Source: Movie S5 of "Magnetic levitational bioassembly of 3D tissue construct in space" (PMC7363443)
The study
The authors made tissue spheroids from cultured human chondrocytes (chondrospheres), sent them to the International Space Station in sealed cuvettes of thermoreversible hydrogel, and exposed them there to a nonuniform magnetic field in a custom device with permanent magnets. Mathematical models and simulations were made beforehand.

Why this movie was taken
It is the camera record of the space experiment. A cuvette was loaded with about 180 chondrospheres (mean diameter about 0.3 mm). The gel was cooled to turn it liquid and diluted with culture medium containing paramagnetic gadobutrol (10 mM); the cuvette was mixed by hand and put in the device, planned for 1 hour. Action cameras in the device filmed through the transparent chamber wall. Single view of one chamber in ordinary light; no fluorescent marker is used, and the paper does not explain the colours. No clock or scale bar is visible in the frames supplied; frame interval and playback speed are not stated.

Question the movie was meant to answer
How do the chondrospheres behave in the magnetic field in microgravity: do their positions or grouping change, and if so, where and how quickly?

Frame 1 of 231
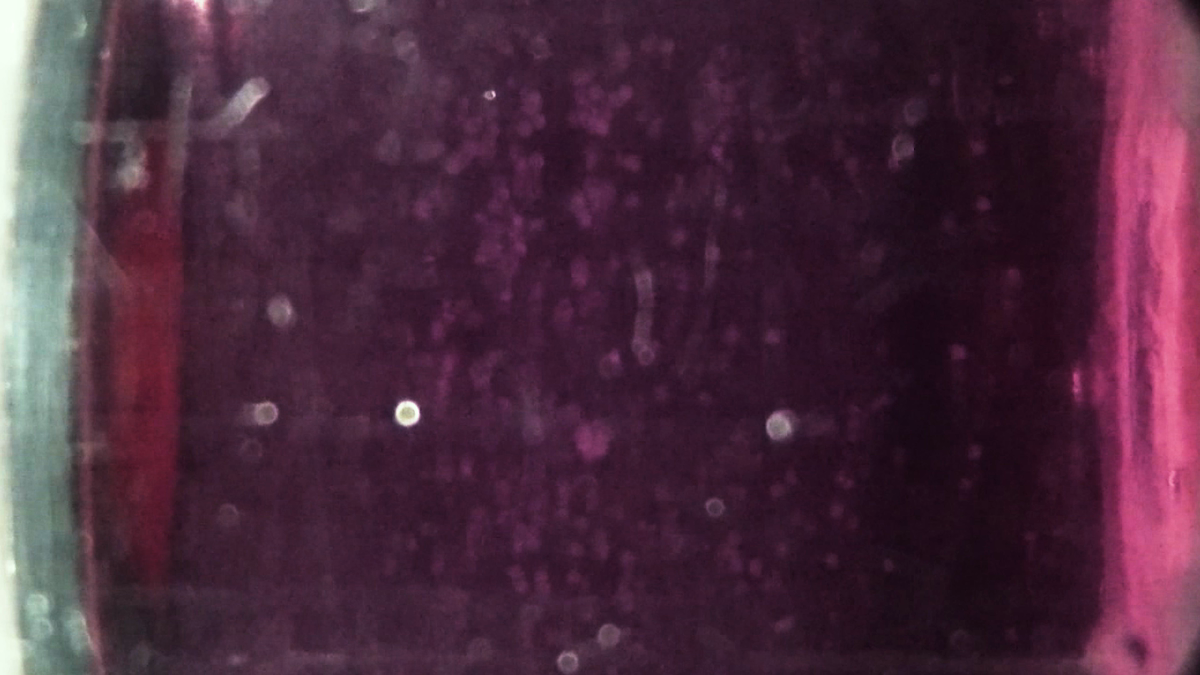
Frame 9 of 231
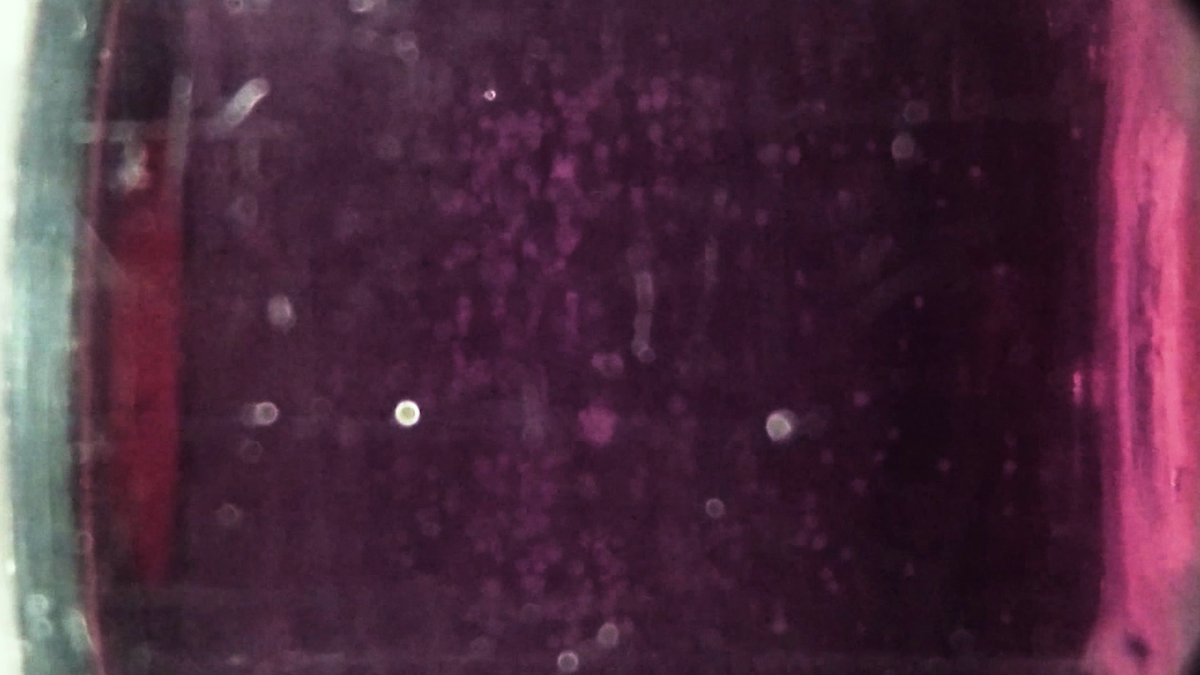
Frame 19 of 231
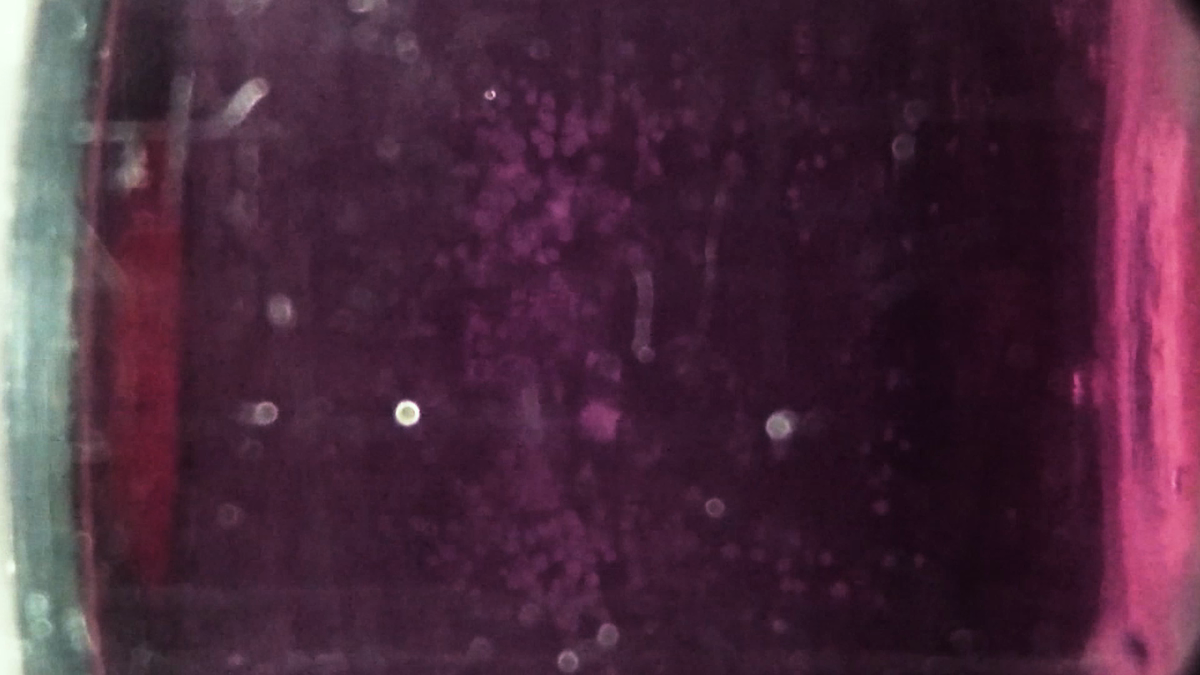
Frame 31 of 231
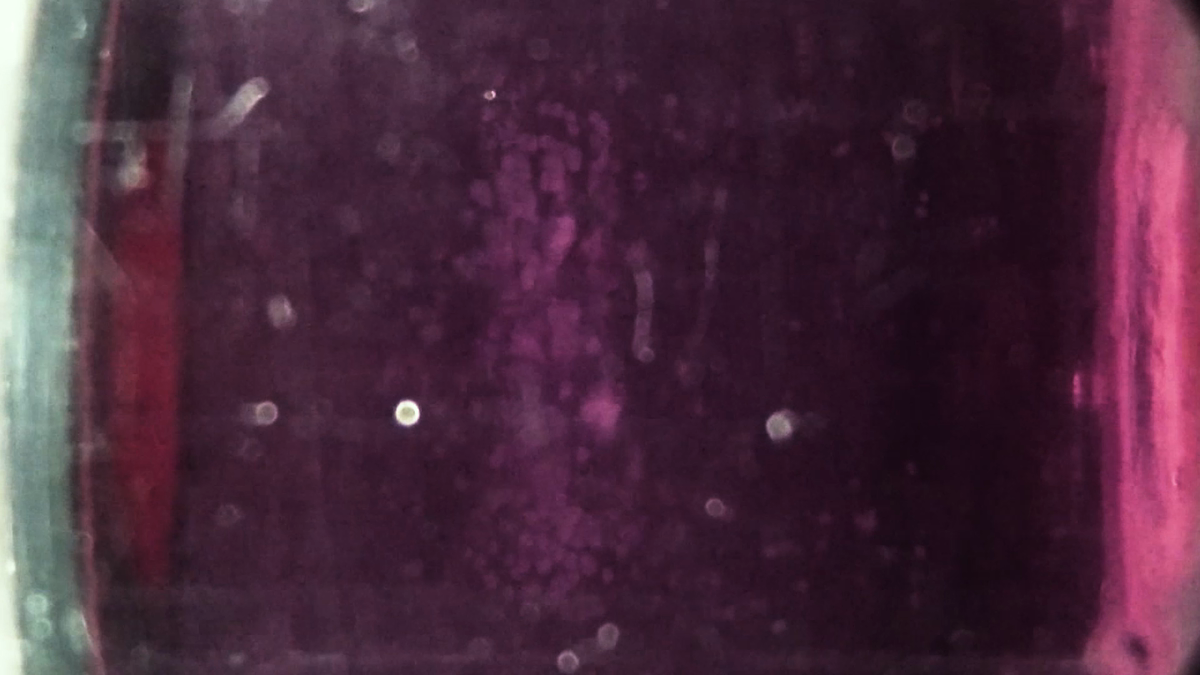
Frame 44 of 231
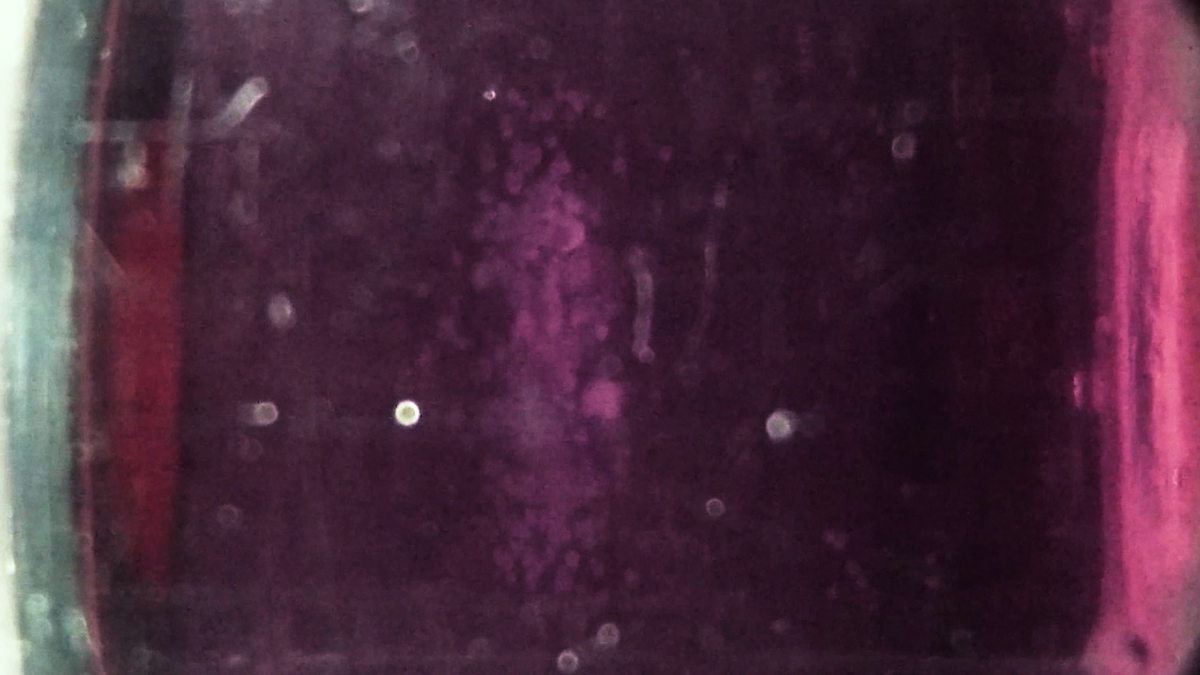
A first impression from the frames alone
The largest body drifts slightly away from the mid-plane while single spheroids converge on it. Seen: the cluster starts off the column axis, on the bright-end side, and is never drawn along the chamber to the axis. Read from the close-ups, it creeps roughly one spheroid diameter or more toward the bright end (mostly before about frame 112), moves across the chamber toward the upper group, and ends as a side lobe. Established: magnetic drift against viscous drag rises steeply with body size, so a free multi-spheroid cluster should centre fastest. Inference: it may lie at a depth where the weak-field surface is displaced or looks displaced in projection, touch the chamber wall, differ in magnetic contrast (for example gadobutrol already soaked in), or be pushed out by the growing column. The notes call it a preformed cluster but do not address this wrong-way displacement.

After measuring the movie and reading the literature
Big clump drifts sideways, and one single too
The one large clump of cartilage spheroids shifts slightly away from the forming column, but the one lone spheroid followed beside it later shifts the same way and settles slightly farther out, so the shift need not be a property of the clump; its cause cannot be settled from one camera view.

Untested first: depth, camera angle and the real field were not measured, and there is one clump, one control spheroid and one film. The cause below is inferred.

In this film a magnetic trap on the Space Station gathers cartilage spheroids into a column. One clump, about three spheroids wide, is present from frame 1. The first reader noted that it drifts away from the column while others converge, and found this odd because large bodies should centre fastest.

The drift is real. Two static marks do not move, while the clump goes from x 591 to 614, a mean net shift of 21 pixels, about two spheroid widths, nearly finished by frame 70. It is one outlined body to about frame 106, then a lobe continuous in position. Relative to the column, however, it does not move farther out: the offset goes from 65 to 59 pixels in its own rows and from 66 to 43 above, although these column positions are biased by late arrivals.

The drift need not belong to the clump. The one single spheroid followed, just above it and separated from the column by a gap, moves outward 30 pixels between frames 23 and 83 and rests about 6 pixels farther out than the clump. Against a simple common drift, this single first moved inward (610 to 592, beside a bubble that may confuse the track), when the clump was moving outward. The shared resting place is therefore firmer than a shared motion.

The best reading, about even odds, is that the trap's mid-plane at their depth appears to the right of the column axis, and both bodies approach it from the left. The simulated trap is thin along the chamber and long in depth, and the column's bright, sharp material lies to the right. Against it, the clump does not enlarge and is not drawn back to the axis as depth convergence would predict, unless the packed column blocks it. A tilted field, stirring in the first frames, or pushing at contact remain possible.

The size expectation is a lead only. After frame 10 the clump centres vertically at 0.009-0.014 per frame, against a median of 0.0097 for 51 single-track segments, while the model's radius-squared rule gives ninefold for a solid body. Depth and crowding were not matched.

Figure 5A prints the clump at 5-15 minutes without any comment that I found; I cannot see it in the 0 min panel. Mass-independent motion in microgravity is known under another regime (PMC5144004). Overall: a correct observation, probably of ordinary cause.

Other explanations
1. True displacement or tilt of the weak-field surface in that region. For: one single and the clump end together. Against: nothing measured; inseparable from projection with one view. About 20%.
2. Pushing by the growing column. For: the second step (605 to 613, frames 41-61) coincides with contact. Against: the first 10-14 px precede contact, and the single drifts across a visible gap. About 12% as main cause; may add to the second step.
3. Residual stirring flow. For: half the drift is in frames 1-13, when the clump also moves fastest vertically (0.0275 per frame) and the single moves the opposite way. Against: the later half, and the single's frames 23-83. About 12%.
4. Different magnetic contrast of the clump (pre-soaking). Against: it centres vertically at the singles' rate; the one single followed also drifts out. About 3%.
5. Contact with the wall. Against: it travels about 110 px vertically; drag near a wall was not tested. About 3%.

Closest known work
Nearest: PMC7363443 (opened, source). Same: the clump is printed in Fig. 5A and the thin trap is simulated. Left as new: only the tracks of this clump and one single.
PMC9856290 (opened by passages): review by overlapping authors on gathering at the lowest field in this bioassembler; the passages seen do not discuss clump size or offset.
PMC5144004 (opened by passages): sub-millimetre grains in microgravity move near a permanent magnet independently of mass. Same: size need not set the motion. Differs: their rule does not rest on viscous drag, while here drag in a gel should make speed rise with size.
PMC6915689 and PMC10511261 (not opened): reviews, search results only.

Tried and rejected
Automatic tracking to map zero horizontal velocity: too few tracks, crossings scattered from -402 to 1752 px, not used. Apparent size as depth cue: flat before contact. Late straggler as a second control for resting place: tracker lost it at about frame 142, so the control remains one spheroid. First column run failed for memory, redone; its rows 330-430 show the column moving inward 575 to 557 and then outward to 569, so column drift is not uniform. Searches for a size or clump effect in such a trap found none.

